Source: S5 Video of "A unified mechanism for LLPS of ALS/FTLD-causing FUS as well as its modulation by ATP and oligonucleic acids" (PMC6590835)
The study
FUS is an RNA-binding protein linked to ALS and frontotemporal dementia that can undergo liquid–liquid phase separation, forming liquid droplets in solution. The authors use NMR and differential interference contrast (DIC) microscopy on purified FUS and its fragments, alone or mixed with ATP, related small molecules, RNA or single-stranded DNA.

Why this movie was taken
It is one of a set filming full-length FUS alone and with different amounts of nucleic acid. There are no cells. The sample is recombinant, tag-free, unlabelled FUS at 20 µM in 5 mM sodium phosphate, pH 6.0, with 1 mM MgCl2, at 25 °C, plus TssDNA, a 24-base telomeric single-stranded DNA, (TTAGGG)4, at a FUS:TssDNA molar ratio of 1:5. Single greyscale DIC view of a 50 µl sample; no fluorescent marker. Light or dark contrast reflects optical differences and focus. The black side bars are not part of the image. Frame interval and scale are not given.

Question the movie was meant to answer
At this FUS:TssDNA ratio, are droplets present, and if so how many, how large, and how do they behave?

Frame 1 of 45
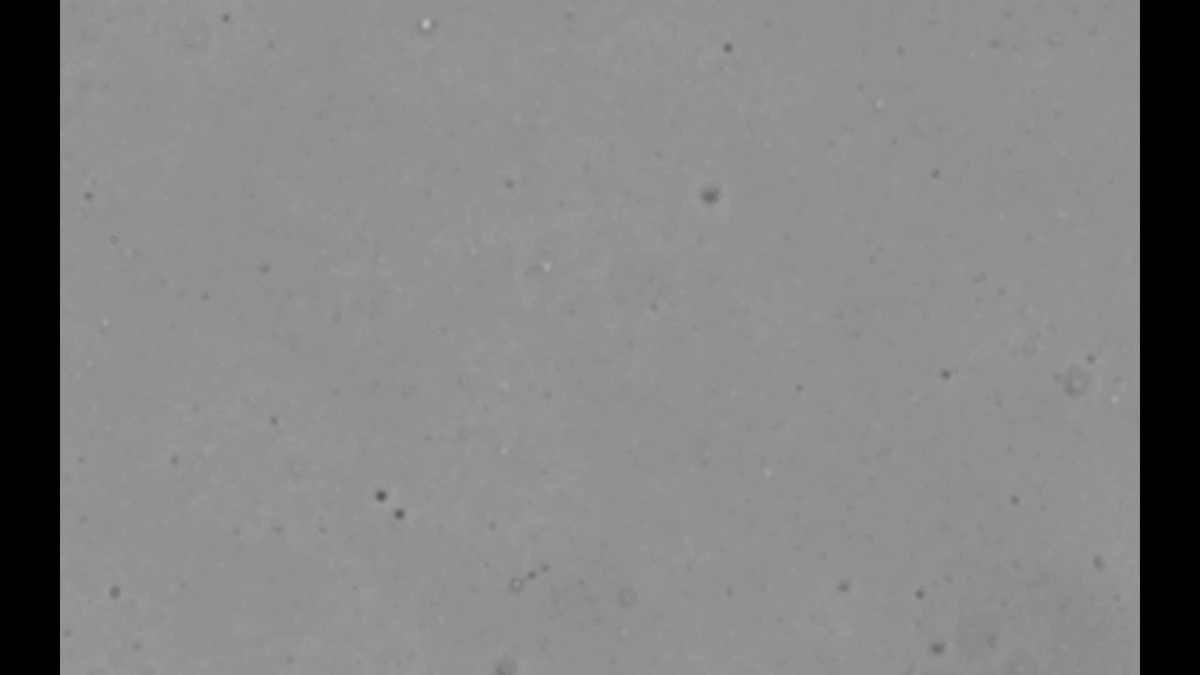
Full-length FUS in this mixture can either condense into protein-rich droplets or stay dispersed, and the added DNA affects which one wins. Its N-terminal prion-like domain is rich in Gln, Gly, Ser and Tyr, while its RGG regions carry many arginines. In other work, tyrosine-arginine contacts among these parts drive condensation, and the RGG regions, RRM and zinc finger bind nucleic acid. A strand that bridges several FUS molecules can promote droplets, whereas an excess can occupy the binding sites and add negative charge, dissolving them. Here, 100 µM TssDNA faces 20 µM FUS, so the experiment probes the DNA-rich side of that balance.

The sample now holds only a sparse population of small, round bodies, consistent with FUS-DNA droplets, in an otherwise nearly uniform solution. Most are tiny; a few larger ones stand out, including two close neighbours that remain separate. Fainter rings and blurred spots are probably bodies at other depths, so apparent size is unreliable. Most FUS may be dispersed, but DIC cannot measure that fraction. One frame also cannot distinguish liquid droplets from solid particles or show whether they are forming or dissolving; drift, fusion or shrinkage would help decide.

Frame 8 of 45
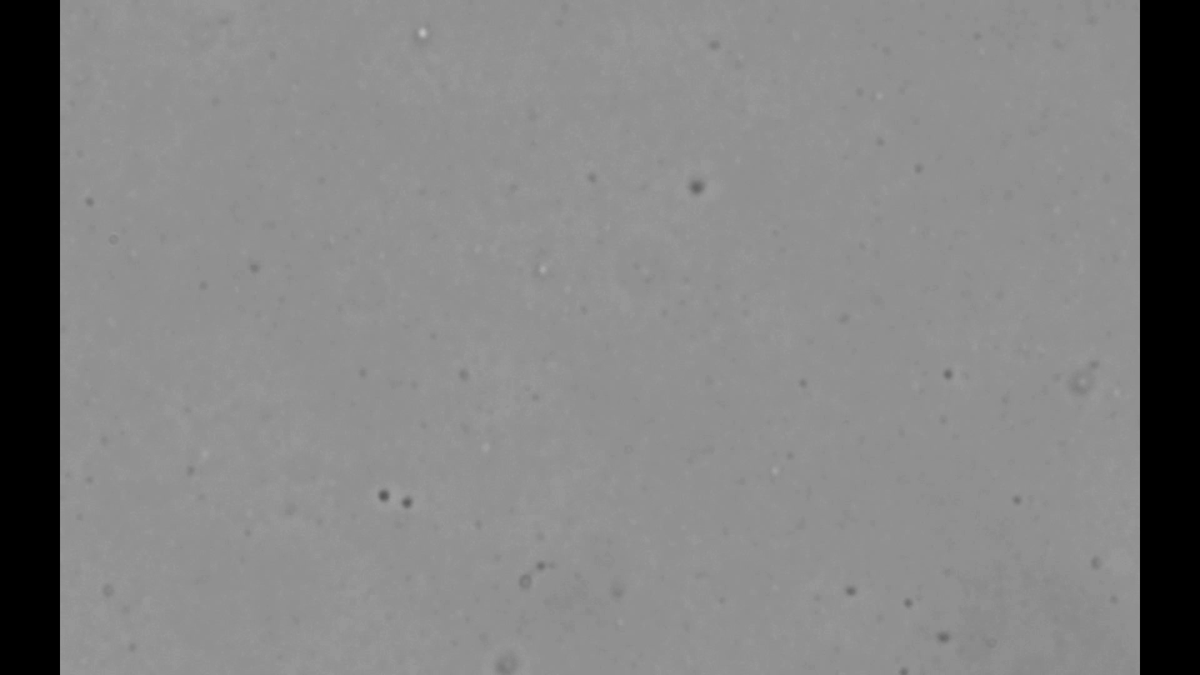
The condensed bodies persist as a sparse, freely suspended population, with no clear net condensation or dissolution. Neighbours move by small amounts in different directions: the large dark body shifts one way while several bodies elsewhere move other ways or barely at all. This fits Brownian motion better than bulk flow, and argues that most are not stuck to the glass. Some small bodies fade into rings or blur while others sharpen, most simply by drifting through the focal plane rather than dissolving or nucleating.

The close pair pivots, one partner swinging around the other, but the gap hardly closes and they do not fuse. They may never have touched, as they could sit at different depths, so this does not show that they are solid. With so few bodies, collisions should be rare. Excess TssDNA may also leave their surfaces negatively charged and mutually repulsive, but that is a guess. Whether they are liquid remains untested.

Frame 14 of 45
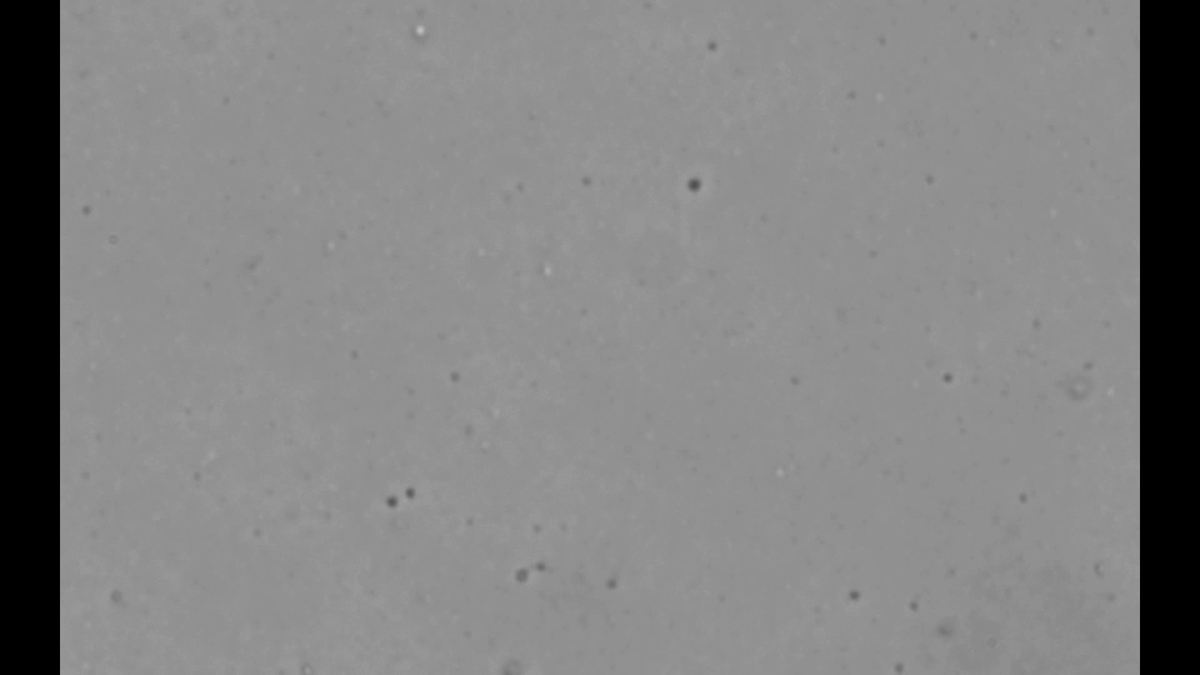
The condensed bodies keep diffusing as separate particles, and the population neither grows nor thins noticeably. The close pair gives the best test so far: the partners draw nearer, with the gap between centres falling by roughly a quarter, then swing past level and separate slightly. Both stay round, with no neck or merged body between them. This back-and-forth approach fits random thermal motion better than a steady attraction pulling them together. They may still lie at different depths, so it remains a near miss, not evidence of a solid or non-sticky surface.

A second, smaller pair below also stays distinct as its ring-like partner sharpens into a dark spot. Nearby, another blurred body sharpens, while one farther along fades to a blur; the larger dark bodies remain visible. These opposite changes are best explained by depth, not by FUS condensing in one place and dissolving in another. Any exchange of FUS or TssDNA with the solution is invisible here, so a stable count does not show that the bodies are inert.

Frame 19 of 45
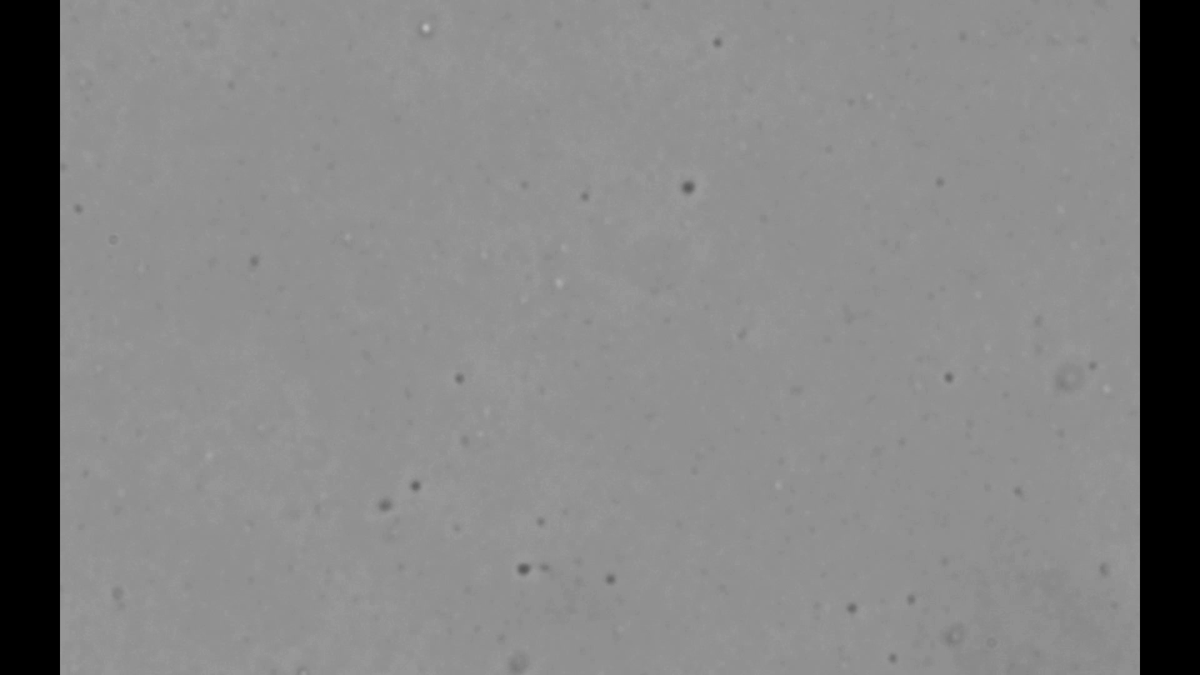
The close pair comes apart, showing that its partners were separate condensed bodies rather than a stuck doublet. The distance between their centres grows to nearly twice that in the previous frame, with much of the gain in one early step and slower, uneven drift after it. One partner then blurs while the other stays sharp, so they probably part in depth too. Both looked sharp at closest approach, so they may have been near the same depth, but contact is still unproven. If they did touch, FUS-DNA contacts between their surfaces were too weak or brief to hold them; DNA-derived charge repulsion is possible, but thermal motion alone suffices.

In the second pair, one body darkens as its neighbour fades, with no merger. That could suggest material passing from one to the other, but opposite shifts in focus explain it more simply. Elsewhere, the sparse population persists without clear net growth or dissolution.

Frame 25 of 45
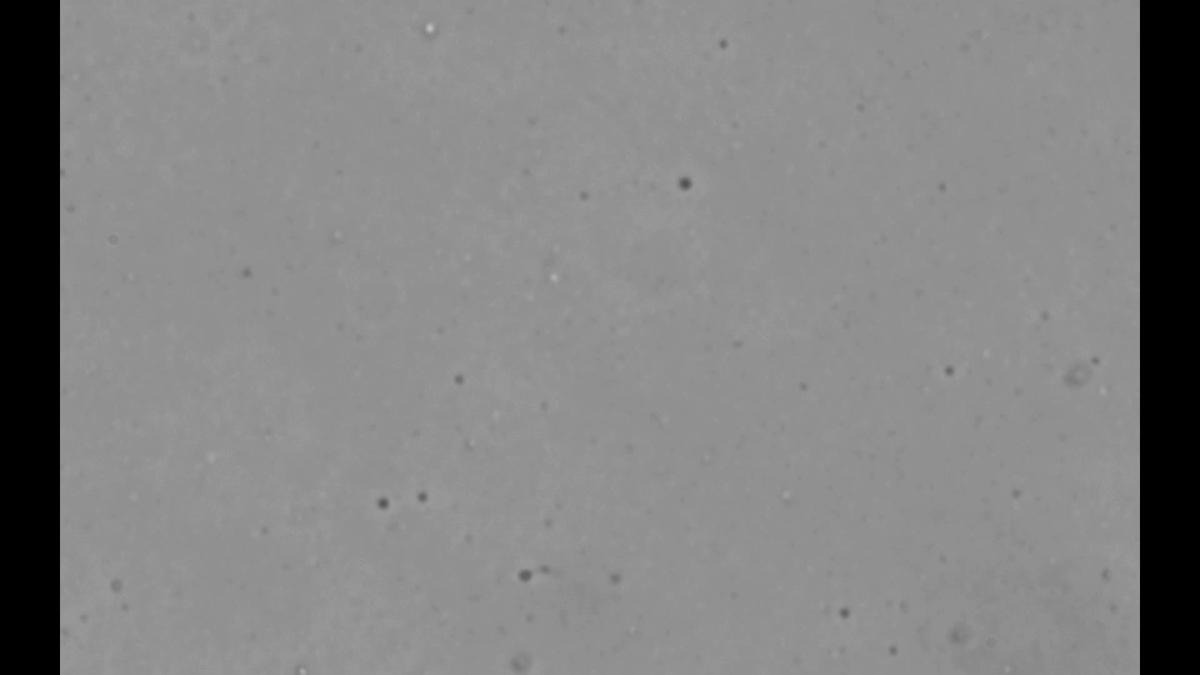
The condensed bodies are still diffusing and changing depth, with no clear net growth or dissolution. The partner in the close pair that had blurred becomes sharp and dark again, then stays so, which confirms that it had left focus rather than begun to dissolve. With both partners sharp and probably at similar depths, their line of centres swings by about 25 degrees while their separation grows only about a tenth. They therefore neither return to each other nor keep separating steadily, as expected of independent Brownian motion without a detectable lasting attraction.

The second pair turns slightly at nearly constant spacing. Its fainter member persists, weakening the idea that it was feeding its darker neighbour. The pair could be loosely associated, or simply diffusing side by side at different depths. Elsewhere, a few small bodies blur or fade while others hold their contrast, again favouring depth changes. With no fusion seen, whether the bodies are liquid stays open.

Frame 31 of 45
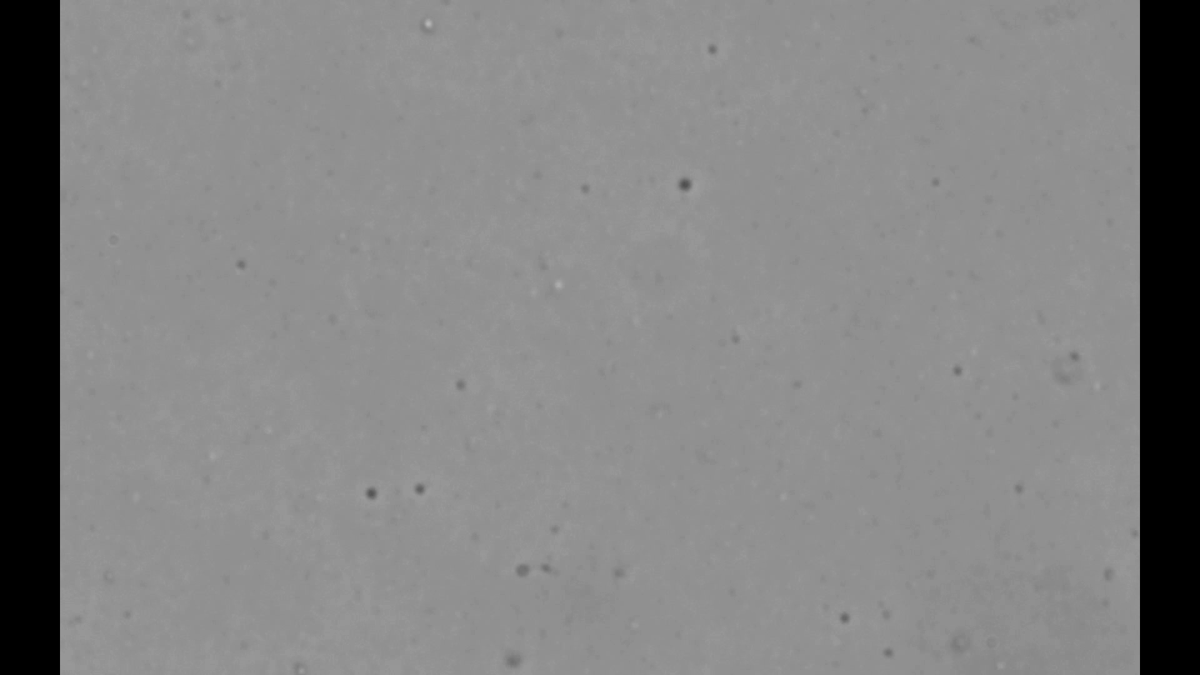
The condensed bodies keep diffusing independently, with no sign of net growth or dissolution. The close pair first narrows by about a tenth, then widens to end about a fifth farther apart than before, with both partners sharp. That reversal is what random thermal motion gives, and their surfaces again show no attraction strong enough to draw them together.

In the second pair, the darker member pales toward a ring while its fainter neighbour sharpens slightly, reversing the earlier contrast change and further weakening the idea of one-way material transfer. The darker member moves more than its neighbour, so their line turns by about ten degrees and their spacing grows by about a tenth. They do not move as one rigid unit, but they stay close enough that loose association remains possible.

Near the far edge, a small sharp body that has stayed beside a broad, blurred one since the start now moves over its rim. Their different focus suggests they are at different depths, making this probably a projected overlap rather than contact or fusion. The bodies' liquidity therefore remains untested.

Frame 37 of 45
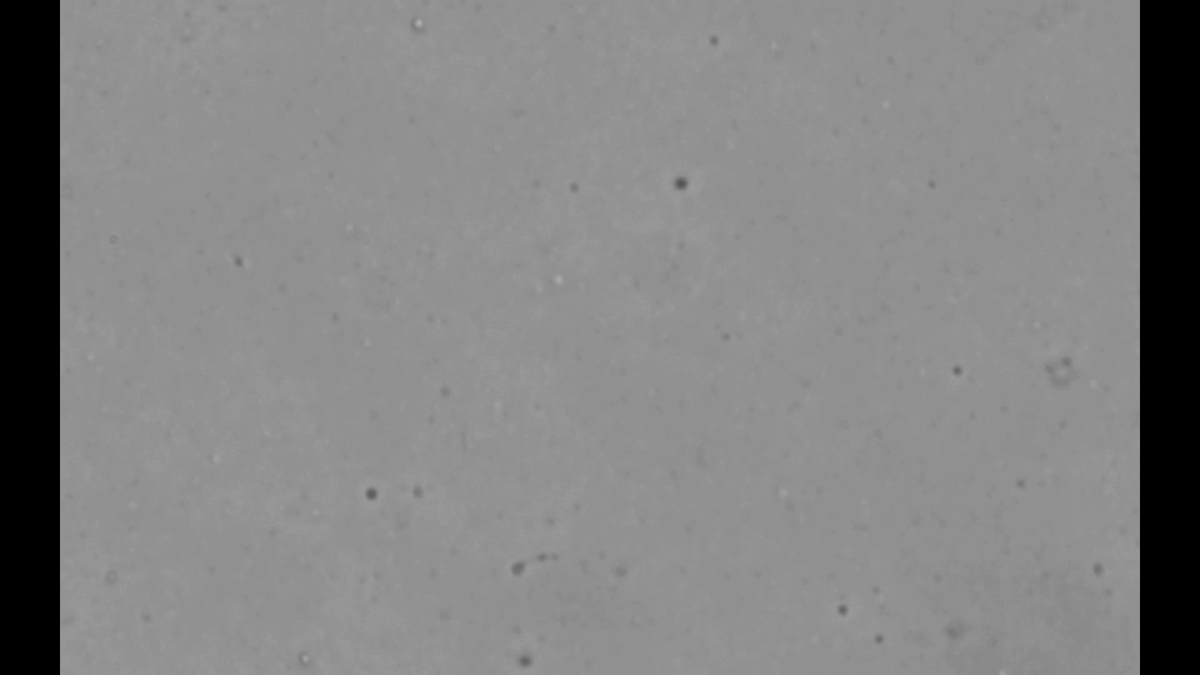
The sparse population still neither grows nor dissolves, but some bodies may be loosely clustered without merging. Near the far edge, the broad blurred body now shows an uneven ring of darker spots. That could be a clump of small FUS-DNA bodies that adhere without rounding into one, as gelled or solid material would. A single body out of focus also makes a ring, however, as the darker member of the second pair did at the start. The small body over its rim stays there and edges inward while remaining much sharper than the ring, so a projected overlap is still the simplest reading.

The second pair turns by roughly 20 degrees while its spacing widens by about a seventh, and the tiny third spot beyond the fainter member sharpens again, completing a bent row. The darker member, nearly round before, becomes oval, about 1.4 times as long as wide, while well-focused bodies elsewhere stay close to round. Another small body may lie against it, or it may be a tilted, uneven clump; defocus could exaggerate the shape. The row's flexing rules out a rigid chain, but its members stay near one another, as loose DNA bridging might allow.

The close pair widens slightly, then narrows again as one partner blurs, while a body at the lower edge sharpens, consistent with diffusion through depth. No fusion occurs, so liquidity remains unproven.

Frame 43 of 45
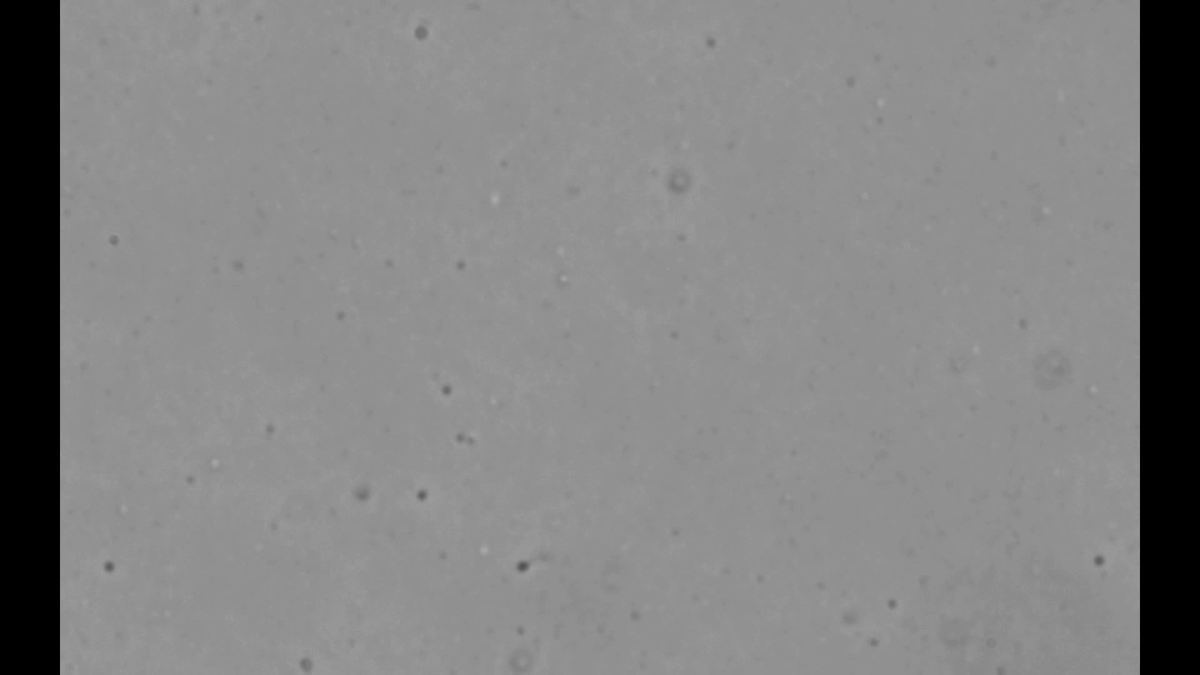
The suspension remains sparse, with no evidence of sudden condensation or dissolution. After modest diffusion, many bodies change contrast together in the last step while largely keeping their positions. The large dark body becomes a ring as faint rings elsewhere sharpen, so the focal plane almost certainly shifted. Newly visible bodies, including a tiny doublet, were probably already present at another depth, and counts before and after the shift are not directly comparable.

The close pair had already widened by about a fifth, mostly in one step, before the shift. One partner then blurs as the other sharpens, confirming that they sit at different depths.

In the bent row, the darker member sharpens while its neighbour and the third spot fade, so the row probably slants through depth; that weakens the case for contact. The far-edge ring and its small companion blur together, compatible with one clump but not proof of adhesion. With no fusion seen, liquidity remains untested.

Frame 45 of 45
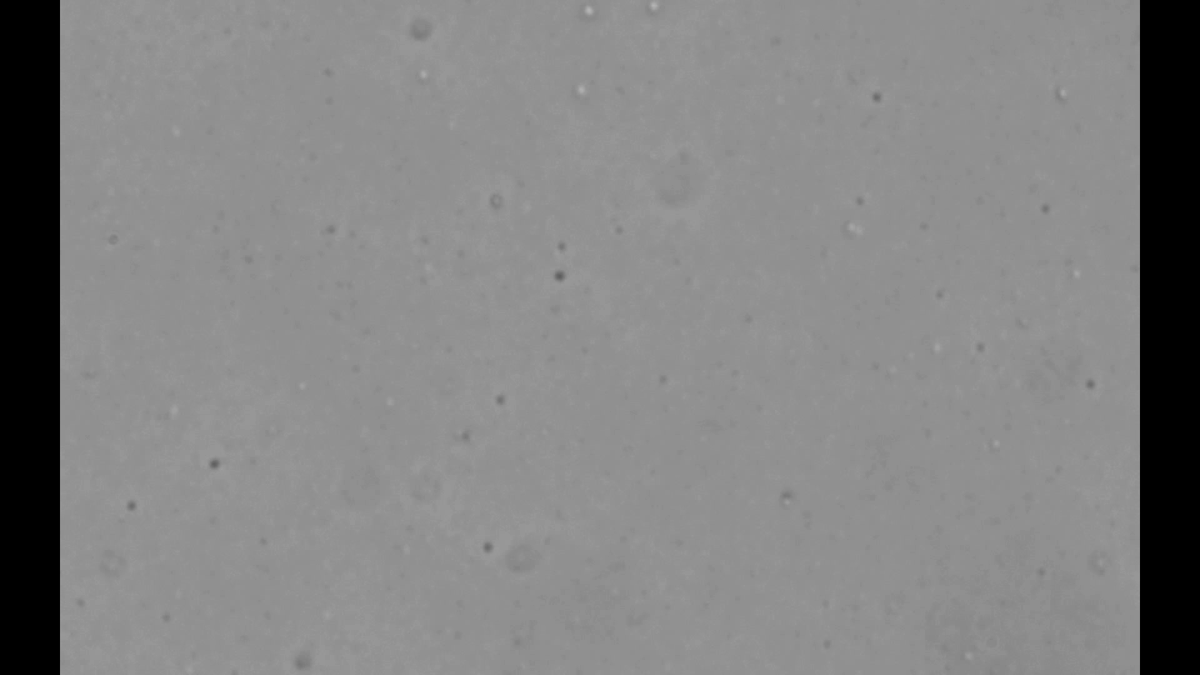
The suspension shows no new condensation or dissolution; instead, a second focus shift exposes FUS-DNA bodies at another depth. Sharp dark bodies, including both partners of the close pair, turn into broad faint rings nearly in place, while several bright specks become sharp dark spots close to their former positions. Those specks were therefore probably condensed bodies beyond focus. Fresh bright specks appear too, probably bodies at yet other depths, so any single plane undercounts the population. The tiny doublet and the bent row lose their detail, and the far-edge clump fades, leaving adhesion unresolved.

Overall, at 1:5 the sample holds sparse, mostly tiny, round bodies that diffuse freely without a clear fusion. In the companion movies, FUS alone shows a few bodies, some larger than any sharp one here, whereas a 1:1 mixture is crowded with hundreds of droplets, many of them large. So moderate TssDNA promotes condensation and excess appears to reverse it, probably by occupying FUS's arginine-rich and folded binding sites and adding charge, which limits bridging. NMR work agrees: FUS signals vanish at 1:1, where condensation is enhanced, and some return at 1:5 (PMC11346406). No droplet is seen dissolving here, and the movie does not establish that the remaining bodies are liquid.

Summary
FUS can condense through tyrosine-arginine contacts between its prion-like domain and RGG regions (PMC5927716). In other work, low amounts of nucleic acid promote condensation, whereas excess occupies the arginine-rich and folded binding sites and opposes it (PMC11346406). Here, with five DNA strands per FUS, the sample keeps only sparse, mostly tiny round bodies, probably FUS-DNA condensates.

With no frame interval given, times are frame numbers; most images are shown twice, so the 45 frames hold only 24 distinct views. Through frames 1-42 the bodies undergo Brownian motion: their mean squared displacement grows in proportion to elapsed views, with no clear net growth or dissolution. A close pair approaches by about a third by frames 12-13, then separates to nearly twice its starting spacing by frame 37 and about 2.2 times by frame 41, so no lasting attraction held it. A ring-like body and a bent row keep their neighbours near without merging. In frames 43-45, focus shifts expose other bodies at another depth; this is not new condensation.

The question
Largely answered for number and behaviour. Sparse droplet-like bodies are present in every frame: roughly ten to twenty distinct ones per focal plane, plus many fainter specks. Most are tiny and a few larger. Absolute sizes cannot be given without a scale, and defocus distorts apparent size. Frame 45 shows that one plane undercounts them. The companion movies give the context. FUS alone shows about twenty bodies, a few larger than any sharp one here; TssDNA at 1:1 shows over 300 visible regions, many of them large droplets, covering about 15% of the field; at 1:5 under 0.5% is covered. The 1:5 sample therefore lacks the large droplets rather than all bodies. The comparison assumes similar magnification and depth. No fusion is seen, but contact was never proven, so the movie does not establish that the bodies are liquid. Nor does it show droplets dissolving.

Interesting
1. Some bodies may adhere without coalescing. The bent row has three members in frame 1, and its first two stay within about 19-27 pixels of each other through frame 43, while the close pair spreads from 18 to 60. Simulated independent walks stayed that close in about 2% of runs, but the row was chosen after seeing it. Its spacing grows by about a quarter between frames 1 and 37 and it bends, arguing against a rigid chain; its darker member turns oval in frames 33-41. Weak DNA bridging or gelled surfaces are possible; confidence is low to moderate. Three-dimensional tracking, optical-tweezer contact and DNase could test this.

2. The bodies occupy several depths without obvious settling. Small size or low excess density could keep them suspended; confidence is moderate for the depths, low for the cause. Timed z-stacks and calibrated tracking would measure settling and size.

3. Some bodies persist despite excess DNA. They could be an equilibrium DNA-rich phase, slowly dissolving condensates or aggregates resistant to DNA; confidence is low. NMR work reports that FUS signals lost at 1:1 return only partly at 1:5 and fully at 1:10 (PMC11346406), so incomplete dissolution at 1:5 is plausible. TssDNA forms a G-quadruplex, but the companion movie with unstructured T24 at 1:5 also shows sparse tiny bodies, so that fold seems unnecessary for the sparse state. Labelled FUS and DNA, FRAP, longer imaging and DNA-only controls could distinguish these.

